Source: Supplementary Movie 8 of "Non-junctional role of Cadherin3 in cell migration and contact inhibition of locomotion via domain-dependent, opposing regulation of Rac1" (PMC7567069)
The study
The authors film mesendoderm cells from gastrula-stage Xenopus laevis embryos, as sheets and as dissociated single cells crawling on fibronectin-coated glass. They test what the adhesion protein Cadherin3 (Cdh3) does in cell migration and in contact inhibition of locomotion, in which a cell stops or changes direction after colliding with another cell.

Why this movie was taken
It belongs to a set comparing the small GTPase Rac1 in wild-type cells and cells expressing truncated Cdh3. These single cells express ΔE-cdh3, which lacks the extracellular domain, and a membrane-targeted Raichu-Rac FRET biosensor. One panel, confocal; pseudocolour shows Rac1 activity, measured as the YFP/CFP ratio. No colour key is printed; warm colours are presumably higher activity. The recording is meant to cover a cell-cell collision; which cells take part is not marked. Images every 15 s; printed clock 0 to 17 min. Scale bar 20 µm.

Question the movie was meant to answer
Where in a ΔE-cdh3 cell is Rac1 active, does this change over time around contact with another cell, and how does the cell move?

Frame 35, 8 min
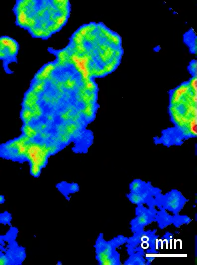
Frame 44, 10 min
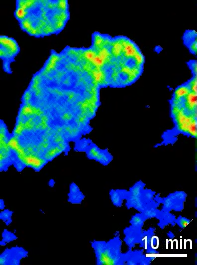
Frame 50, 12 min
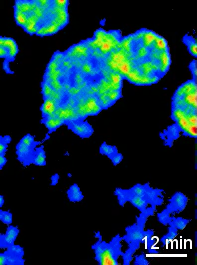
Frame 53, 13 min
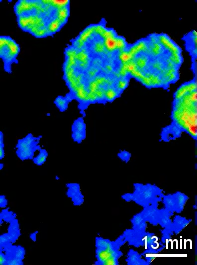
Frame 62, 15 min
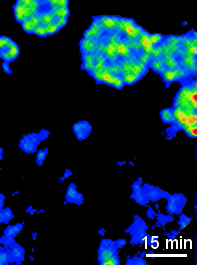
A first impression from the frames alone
A detached, Rac1-poor fragment appears to travel about 14 µm away from its cell. Seen: a small patch beside the flank lobe, briefly linked to it around frame 41, grows into an oval about 8-10 µm long with modestly raised ratio (frames 44-47). It then moves steadily away, while the cell later retracts in a different direction. By scale bar the shift is roughly 14 µm between frames 39 and 53, about 4 µm/min; the fragment then dims and breaks up. The notes treat such pieces as passive scraps. Established: enucleated fragments of some cells, such as fish keratocytes, crawl on their own. Inference: this may be a self-propelled cytoplast made by failed adhesion. It could instead be the thin lamella of an out-of-plane cell, or a different piece appearing at the last position.

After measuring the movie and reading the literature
A dim patch moves outward beside its cell
In one event in one movie, a small faint patch beside a crawling frog embryo cell shifts about 14 µm outward in 3.5 minutes, but it is joined to the cell for half of that time, so the movie cannot show that it is a separate fragment crawling by itself.

First, what is missing: the tests that would show a self-propelled fragment (z-stack, actin and DNA markers, Arp2/3 block, counts across genotypes) cannot be run on this thresholded, single-plane movie, and there is one event.

The first reader saw a dim oval beside the central cell and suggested a detached piece crawling away. The movement is real. From frame 39 to 53 the patch centre shifts about 28 pixels, or 14 µm, in 3.5 minutes. Reference structures shift at most 3.1 pixels. Where the patch can be measured alone (frames 39-40 and 48-53), its outer edge goes from 21.8 to 35.0 µm, so it is not merely vanishing from one side.

Detachment is weaker. The patch looks separate in frames 39-40, is joined to the cell in all seven frames 41-47, and is separate again from frame 48. While near the cell it grows from 131 to 465 pixels; as the cell retracts, its inner edge runs outward at about 9 µm/min and it shrinks to 110 pixels by frame 53. Clearly free advance lasts about 1.25 minutes, with 4.8 µm gained at the front.

'Rac1-poor' needs care: peak colour reaches mid-scale in frames 44-49 and is deep blue only when small. In dim areas low ratio cannot be separated from low signal (inference from the processing).

The simplest reading is a thin side protrusion of the central cell, partly hidden in this plane, which extends while attached and whose tip briefly outlasts retraction. A similar oval lies beside the opposite flank earlier, tethered at first, though its position wavers in frames 13-15. Against this reading, the front still advances after separation. A self-propelled piece, or part of a dim neighbour toward which a thin strand points in frames 45-46, stays possible.

No confirmed counterpart appears in two other Rac1 movies. One look-alike track in the ΔC movie seems to be a hop between stationary pieces, and the wild-type movie has no patch large enough to compare. Nothing links the event to ΔE-cdh3.

Fig. 4G shows this patch at 10 minutes without comment; the perimeter analysis leaves it out. Motile fragments lacking a cell body are established in fish keratocytes. My searches found no Xenopus mesendoderm case, which is limited evidence.

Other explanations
1. Self-propelled cytoplast (about 20%). Tests needed: z-stack, membrane and actin marker, DNA marker, Arp2/3 block, counts in wild type and ΔE. None can be run on this file. For: front and rear both advance after separation, against the cell's retraction and with no field drift. Against: seen clearly free for only about 1.25 min in 1 event while shrinking about fourfold, then it breaks up; 1 of 5 tracked patches of 30 µm² or more in this movie moves over 10 µm.
2. Part of another, dim or out-of-plane cell (about 20%). For: the lower-right neighbour appears as patchy low signal, and in frames 45-46 a thin strand runs from the patch toward it; the right-hand cell has a dim protrusion pointing toward the site. Against: no continuous link to either neighbour in frames viewed; the visible link is to the central cell.
3. Different pieces joined by eye, or threshold flicker (about 5%). Against: stepwise overlap through frames 39-53. Still possible for the specks after frame 54.
4. Drift: excluded. Passive flow: unlikely, since neighbouring patches stay nearly still.

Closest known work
Nearest opened: PMC5206284, a model of lamellipodial fragments that reviews keratocyte fragments lacking a cell body, either stationary and round or motile and crescent-shaped (citing Verkhovsky et al. 1999). Same: a possible detached piece that moves. Differs: fish keratocytes, fragments made with staurosporine, actin and myosin imaged. Left as new, if the reading were true: the cell type and spontaneous shedding, from one unproven event.
PMC2645504 (opened): model of locomotion and cytofission, with Dictyostelium cells torn into crawling pieces. Same: separation by traction is a possible route. Differs: organism and large pieces.
Not opened, search abstract only: PMC12341899 (enucleated cells), PMC3086868 (keratocyte adhesion and shape). Searches aimed at Xenopus fragments returned no match among titles and abstracts.

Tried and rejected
Drift (rejected). Rear erosion alone (rejected: the front is further out too, a check, but erosion inflates the late centroid speed). Looking for a hidden bridge in the black area (not possible, background clipped). Edge fit over frames 39-53 (3.6 µm/min): set aside, because frames 42-47 measured the merged cell. Automatic tracking in three Rac1 movies: it caught the main patch only from frame 48, gave a 7.0 µm track at 4.0 µm/min for the opposite-flank patch in frames 7-14, whose later position is back near the start (28,140 in frame 17), and a look-alike in Movie 9 that seems to be a hop between pieces. Short tracks are weak evidence.

